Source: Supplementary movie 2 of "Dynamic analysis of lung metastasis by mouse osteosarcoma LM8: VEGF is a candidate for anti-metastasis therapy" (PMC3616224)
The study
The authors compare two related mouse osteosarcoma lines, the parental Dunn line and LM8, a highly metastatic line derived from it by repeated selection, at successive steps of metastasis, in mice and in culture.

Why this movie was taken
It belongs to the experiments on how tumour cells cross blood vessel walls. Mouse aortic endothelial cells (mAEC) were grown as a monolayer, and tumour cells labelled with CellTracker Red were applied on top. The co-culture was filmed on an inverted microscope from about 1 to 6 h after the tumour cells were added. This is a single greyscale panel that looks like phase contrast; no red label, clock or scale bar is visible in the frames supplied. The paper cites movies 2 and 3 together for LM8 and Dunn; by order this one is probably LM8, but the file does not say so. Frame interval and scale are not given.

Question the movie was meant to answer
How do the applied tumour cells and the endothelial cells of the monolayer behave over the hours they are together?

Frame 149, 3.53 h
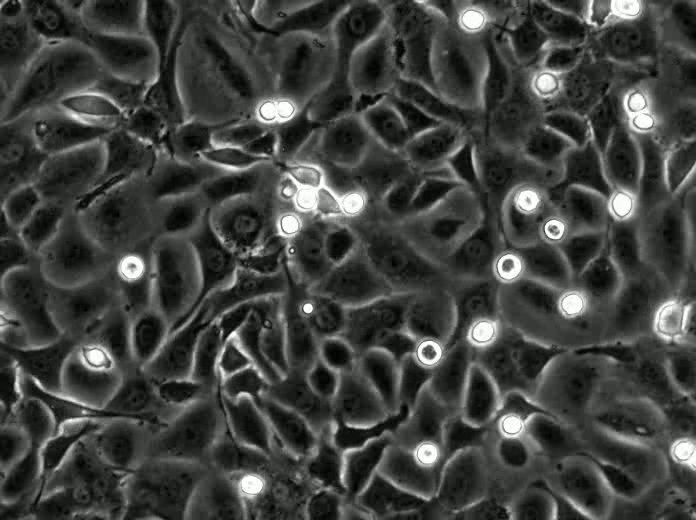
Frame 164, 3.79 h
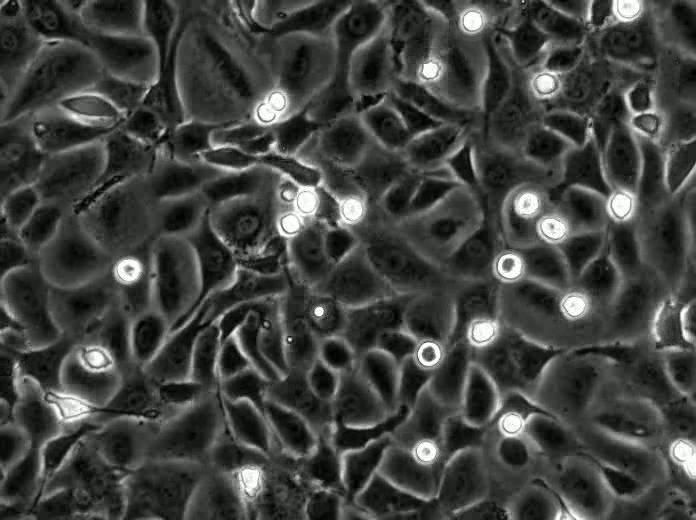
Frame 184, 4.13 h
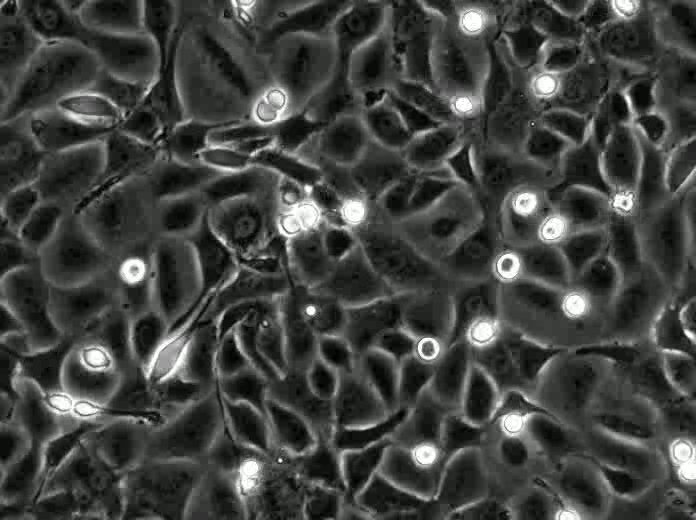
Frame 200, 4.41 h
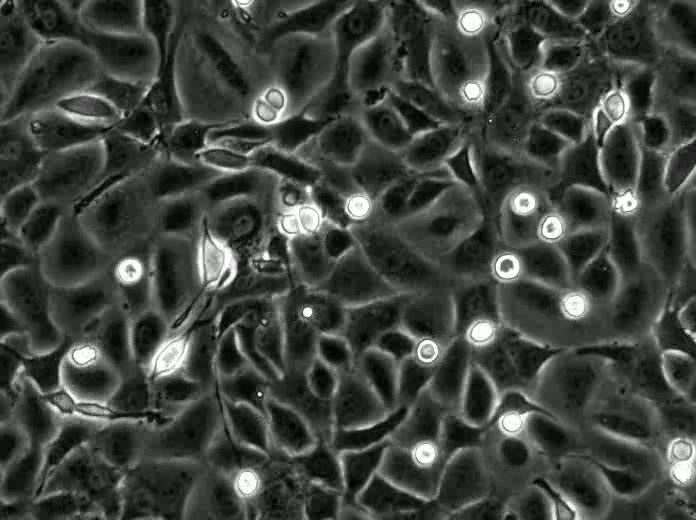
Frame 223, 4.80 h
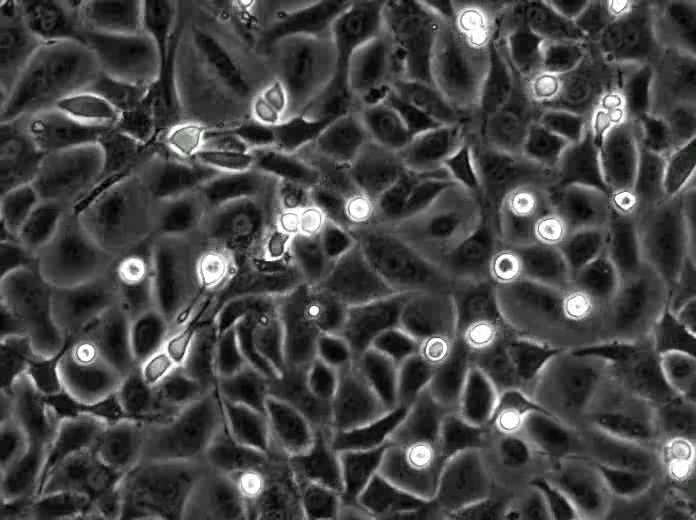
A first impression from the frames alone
A spread tumour cell may be dislodged by mitotic contraction of its neighbours. Seen: this cell held a grey lens shape from about 1.7 h. The flat cell just below it then contracted and cleaved (about 3.6-4.13 h), and the neighbour to its right contracted abruptly (4.01-4.08 h). From about 4.22 h the lens lost its pointed ends, blebbed and ended as a smaller round cell. Inference: neighbouring mitoses pulled on or detached its contacts, so turnover of the sheet could expel partly spread cells. It is one event, and coincidence or injury of the cell itself is possible.

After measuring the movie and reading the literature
Cell blebs and rounds near dividing sheet cells
A partly spread cell, probably a tumour cell, lying on an endothelial sheet bubbled and shrank to a small ball soon after two nearby sheet cells contracted, but it did not visibly touch them, and 9 of 12 such events in the companion movie had no dividing neighbour in view, so collapse of the cell itself is the likelier explanation.

The test that would decide cause, the rate of collapse with and without a touching dividing neighbour, could not be made here: no label is visible, contacts are unresolved and cell-hours at risk were not counted. What follows is one event plus a tally by eye.

The description is right. A lens-shaped cell sits at the edge of a round sheet cell. A flat cell below contracts at about 3.6 h and cleaves by about 4.05 h; one to the right contracts between frames 175 and 180. At 4.25 h the lens loses its tips, blebs, jumps about 10 px and ends as a small ball by about 4.65 h. Drift is too small to explain it.

The causal reading is not supported. Through both contractions the cell's centre stayed within about 0.7 px and its area and aspect were unchanged. Its outline lay roughly 35-40 px from either neighbour, with a sheet cell between. It then moved away from both. Recoil from a hidden anchor remains possible.

The sequence is common. I found 17 blebbing events by eye, 5 in this movie and 12 in the Dunn movie. Of the 16 others, 12 had no dividing cell in the window, 2 had one near and 2 touched one. A dividing neighbour is therefore not required. Two events go against me: Dunn cell E12 begins to bleb while a touching sheet cell is contracting, and E9 retracts some 25-30 frames after a touching cell cleaves. Without a chance expectation I cannot say whether 2 is many. Some comparators are weaker: C and D were round already and did not clearly shrink, and A shrank only modestly. Three attached cells touching a dividing cell stayed put, but were round.

The best explanation is collapse of the cell by its own programme, probably apoptosis-like, coinciding with nearby divisions. Blebbing and shrinkage are seen; death, tumour identity and cause are inferred.

The paper plots attachment and endothelial mitosis and notes gaps during mitosis; the passages and Figs 3 and 4 do not report release or death of attached cells. Nearest known is PMC4268690: endothelial division strains the sheet around it, without tumour cells. PMC10165398 shows that partial adhesion loss drives rounding, by enzyme. What is left as new, release of a tumour cell by a dividing endothelial cell, is untested. Percent-attached counts in this assay may partly reflect survival (inference).

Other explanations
1) Neighbour contraction dislodged it (first reader): about 12%. For: follows the contractions by about 0.65 and 0.2 h; the lost lower-right tip faces the right neighbour, so recoil from a hidden anchor is possible. E12 (Dunn) starts blebbing at frames 117-120 while a touching sheet cell is contracting; E9 retracts at 126-132, about 25-30 frames after a touching cell cleaved at 96-102. Against: no visible contact, no displacement or stretch in either contraction, jump away from both; 12 of 16 other events lack a divider in the window. Three round attached cells touching a sheet cell that contracts and divides about frames 106-164 did not bleb, though being round they test it weakly. 2) The cell's own mitotic rounding: 3%. A spread cell near (260,110) stays spread while a touching cell rounds and cleaves (frames 75-105), rounds at 106-108, then itself cleaves; the rounding is ambiguous in cause, but the lens cell never cleaves. 3) Live, reversible bleb-associated detachment: 8%; not excluded without a viability marker. 4) Video artefact: 2%; the change is persistent and drift small.

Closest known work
PMC4268690 (opened, passages read), nearest: division in an endothelial monolayer makes tissue contract toward the site before cytokinesis and expand after, with flows several cell diameters away. Same mechanical premise; no tumour cells, no detachment. PMC10165398 (opened, passages read): partial adhesion loss triggers rounding of interphase HeLa cells; by enzyme, with conditions chosen to avoid blebbing, no dividing neighbours. PMC3616224 (source, passages read): mitosis and gaps in this culture. PMC4183660 and PMC6497229: search abstracts only. Left as new, and untested: that division of a sheet cell could release an attached tumour cell; searches in checks gave no direct match.

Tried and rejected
First automatic outline followed the sheet cell below, discarded; reseeded, it held only to frame 191, so later shape values from it are not used. Threshold area replaced it; it breaks up in some frames (419 and 426 px at frames 171 and 175, before the event), so the shrinkage rests on unbroken frames and the pictures. Threshold tracking failed for cells C and D. Cell A only falls from about 735 to 585-610 px, a weaker shrinkage than cell B (about 780-840 to 240). A greyer, rounder lens at frame 128 (3.17 h, before any neighbour contraction) recovers later and was not explained. My first tally (about 11 Dunn events) was redone at fixed windows: 12, with one more touching case, E12, that goes against my reading. Hazard comparison not run.

